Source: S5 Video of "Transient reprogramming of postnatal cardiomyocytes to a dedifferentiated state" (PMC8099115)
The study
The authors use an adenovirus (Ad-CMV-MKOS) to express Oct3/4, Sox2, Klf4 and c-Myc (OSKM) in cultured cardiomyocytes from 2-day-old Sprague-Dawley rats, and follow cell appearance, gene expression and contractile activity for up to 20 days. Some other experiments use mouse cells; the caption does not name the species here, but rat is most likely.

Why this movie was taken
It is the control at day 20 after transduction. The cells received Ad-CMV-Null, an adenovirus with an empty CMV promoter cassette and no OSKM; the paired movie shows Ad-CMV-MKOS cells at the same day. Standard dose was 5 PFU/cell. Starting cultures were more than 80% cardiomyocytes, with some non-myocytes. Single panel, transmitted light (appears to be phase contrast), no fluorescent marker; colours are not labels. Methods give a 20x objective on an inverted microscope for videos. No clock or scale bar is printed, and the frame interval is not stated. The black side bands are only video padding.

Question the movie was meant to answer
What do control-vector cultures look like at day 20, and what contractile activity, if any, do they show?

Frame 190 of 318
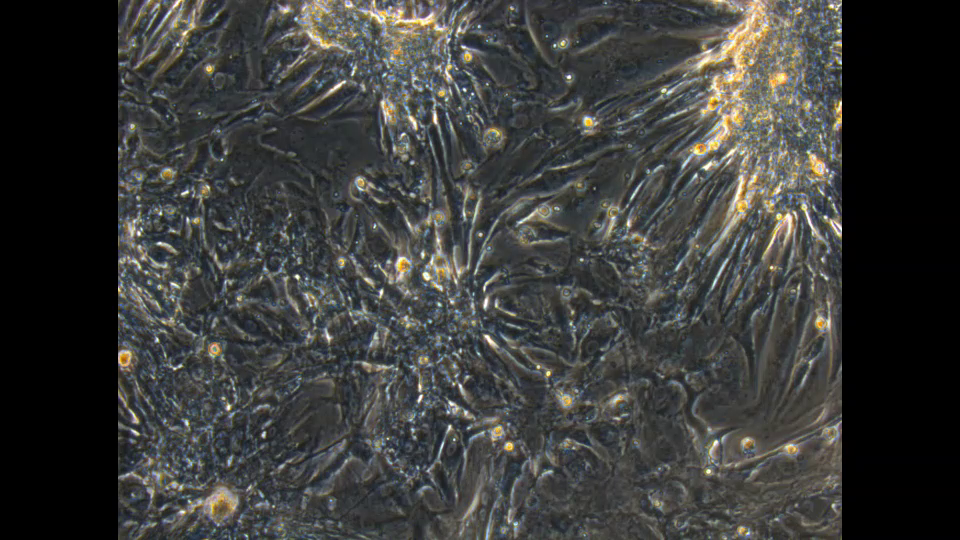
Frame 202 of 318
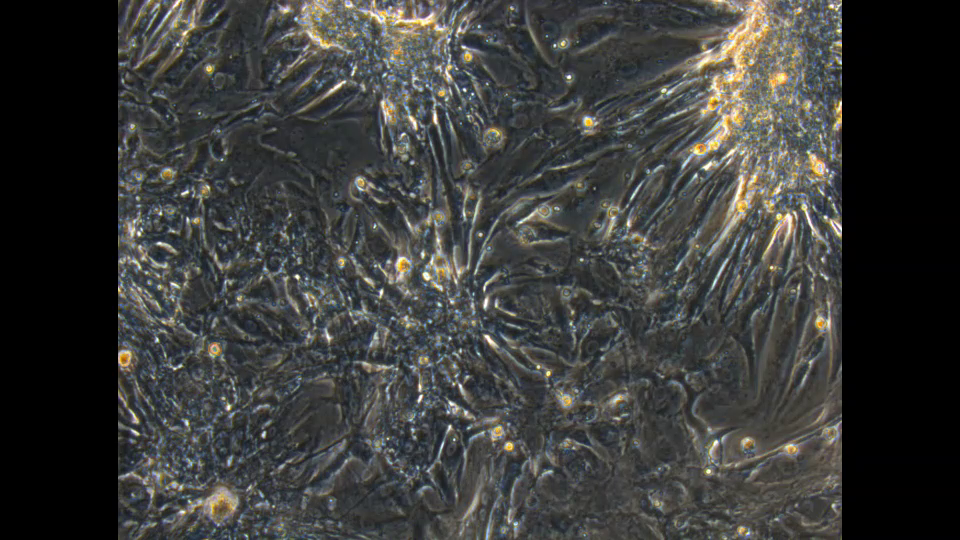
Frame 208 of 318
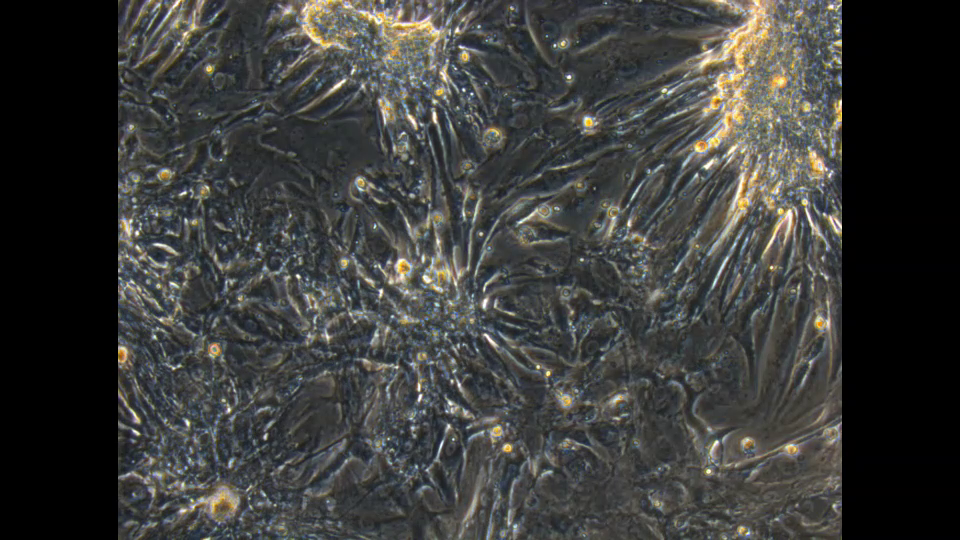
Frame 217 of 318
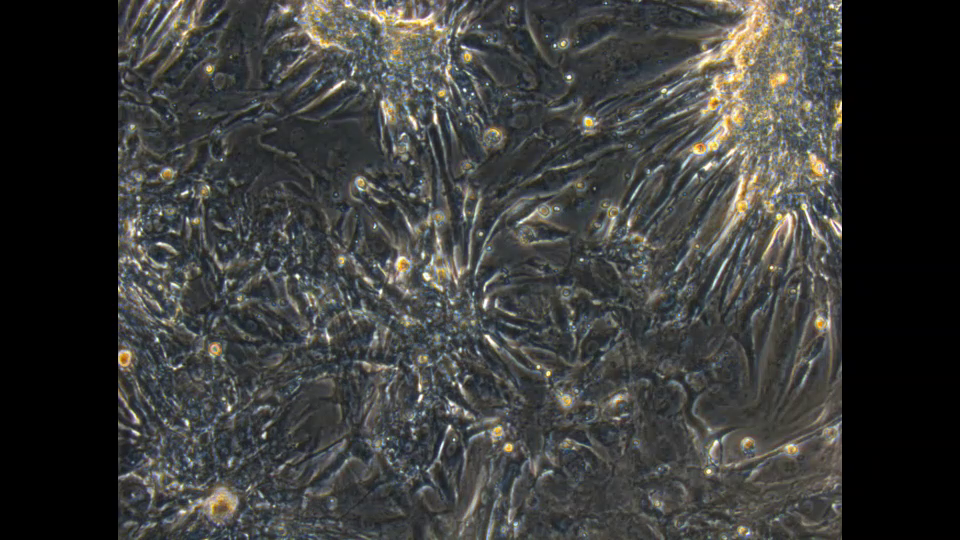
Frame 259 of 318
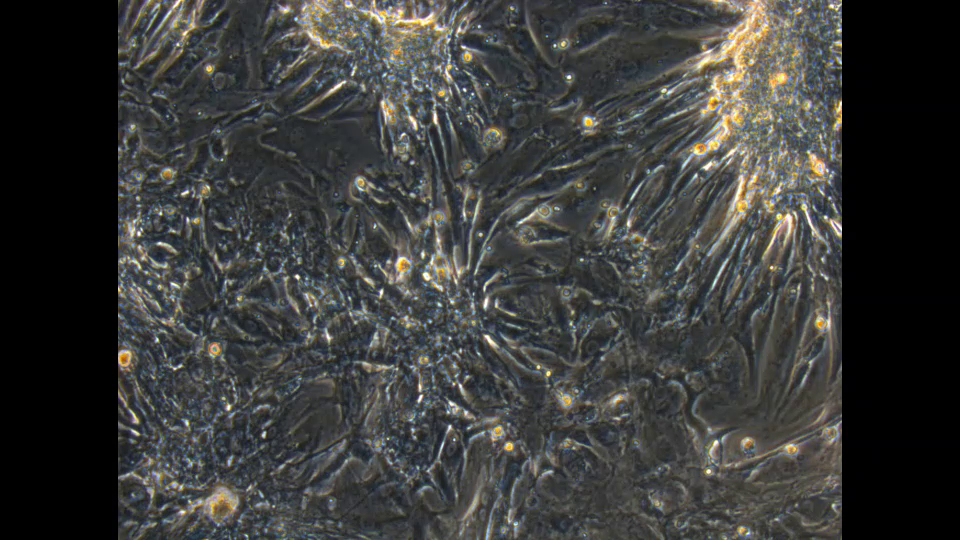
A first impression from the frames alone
Slight movement crosses the upper mound just before the third and fourth beats. Seen: a small disturbance starts on one side of the upper mound around frame 190 and reaches patches nearer the other flank by frame 202, where tissue moves outward; the beat follows at about 205. A similar outward shift of that flank is present at frame 289, just before the beat at about 292. Nothing comparable preceded beats one and two. Inference: active cells may be stretching resting neighbours while slow local release or conduction builds to threshold. Established: in drug-treated rat heart muscle, synchronised waves can trigger a propagated contraction. Two cases do not show cause.

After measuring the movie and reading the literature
Small local heart-cell twitches precede some beats
Between whole-field beats in one culture of rat heart cells, small patches twitch on their own, and one edge of a cell clump moved just before three of four beats (clearly before two), which is too few, and too common at other times, to say it sets the beats off.

The test this idea most needs, showing that the moving patch is excited first, cannot be done: one image per beat onset and no calcium or voltage record. The tests that could be run are weak or against it.

Seen. Between beats this day 20 control culture is not still. Small patches in the mounds and centre cluster twitch and creep. Each image is held for about three frames, with a compression jump every 30, so I compared distinct images. The first reader's motion is real before beats 3 and 4: a patch at 190, another at 193-196, the flank at 199-202, then the beat at 205; and the flank again at 289 before 292. Flow averages 0.2 px, up to about 0.5, opposite to the beat (cosine -0.52, -0.62), with nearby background still. This argues against drift, focus and codec leakage.

Corrected. A faint flank event at 91-94 came before beat 2, partly on a jump; beat 1 had none. So the count is 3 of 4 beats, 2 of 4 clearly. Of four flank episodes one, at 178-181, led to nothing. Other mound parts and clusters stir without a beat.

Association. Mound activity is higher just before beats (5.5 against 0.74 patches, p 0.013, the floor of the test) and the flank hits give p 0.053, with the place chosen afterwards; a lower-left patch does equally well. Stirring is absent from the mound soon after beats in three intervals and commoner later. Leaving out pre-beat images the rise is 0, 1.4, 3.2, but the last value is six images of one interval. In MKOS day 20 stirring repeats without any site before all beats. In MKOS day 10 one patch precedes three of three, but fires mostly at other times. The other control-vector movies beat too fast to test.

Inferred, untested. The motion is best read as spontaneous local contraction, probably from calcium release, with slack tissue pulled by shortening at or beyond the flank. Its apparent speed, under assumed scale and clock, is above the reported 118 um/s for rat calcium waves. Stretch as trigger is not excluded: of three field pulls from lower right, one was soon followed by a beat. At onset the flank is slightly ahead of the right mound but not of the left lobe.

The paper reports only that beating persists; Fig 5C is static. Local calcium waves that synchronise and trigger contraction are known in drug-treated rat muscle. What is left is one dye-free example of similar-looking motion, cause open.

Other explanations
1) Flank stirring triggers the beat (summed local release, afterdepolarisation). For: 3 of 4 beats, 3 of 4 episodes, and pre-beat mound activity above other times (p 0.013, floor). Against: beat 1 has none; beat 2 is 1-2 patches, partly on a keyframe; 178-181 fails; a lower-left patch does as well; place chosen afterwards; no support in 2 of 2 other movies. About 13%.
2) Stretch triggers the beat. For: outward pull before beats 3 and 4; a pull from lower right at 79-90 was followed by beat 2 about 3 images later. Against: a larger such pull at 52-66 had no beat for about 30 frames, and a weak one at 142-154 none for about 50. 1 of 3 field pulls followed. About 5%; not excluded.
3) Stirring and beat share a slow recovery (store refilling, diastolic depolarisation) without one causing the other. Fits the low stirring soon after beats; overlaps with the best explanation and cannot be separated from 1 with 4 beats.
4) Early foot of the beat, or codec leakage. Against: two images early for beat 3, confined to the flank, opposite to the beat. For beat 4 it is one image only. About 3%.
5) Drift, focus or keyframe jump. Against: 190-202 and 289 are not keyframes and nearby background is still. About 1% for beats 3 and 4; larger for the beat 2 event.
Activation order: first-image fraction of peak displacement is slightly higher in the upper mound flank than the right mound at 4 of 4 beats (0.79/0.75, 0.14/0.10, 0.51/0.39, 0.90/0.82), including beat 1 without stirring; but the left lobe and upper-left tissue are equal or higher than the flank at all four, so the flank is not shown to start first.

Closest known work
Nearest, PMC6062622 (opened in passages): in rat trabeculae with isoproterenol plus caffeine, local calcium waves in some myocytes synchronise and can trigger a propagated contraction that includes quiescent cells. Same: local asynchronous activity before a tissue-wide contraction. Differs: adult muscle, drugs, calcium imaged. Left as new: only that comparable-looking motion is visible without dye or these drugs in one long-kept neonatal culture, with cause unshown.
PMC3656860 (opened in passages): theory that spontaneous release has a waiting time and must coincide in many cells; compatible with failed stirrings. 
PMC9842683 (opened in passages): asynchronous calcium waves with oscillatory contraction in membrane-injured rat heart, 118 um/s, not crossing to neighbours. 
PMC4452796 (opened in passages): neonatal rat monolayers with 1-3 spatially restricted activation sites and variable intervals; no pre-beat motion in the passages read. 
PMC9541716 (opened, no match to terms): mechano-electrical influence on murine cultures, from its abstract. 
PMC5612473 and PMC9221049 (abstracts only): sinoatrial local releases; modelled myocyte number for arrhythmia.

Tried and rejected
Raw frame difference as activity measure (held frames and keyframes dominate). Texture-divided index without per-frame normalisation (inflated on keyframes). Beat onset ordering (too coarse). Flow for the beat 2 event (spans keyframe 91). Fixed pre-beat site in MKOS day 20 (none above chance) and MKOS day 10 (patch fires mostly away from beats). Rest-length ramp without pre-beat images: persists to 30-60 frames, then rests on one interval. Positive check: the same maps show all four beats.

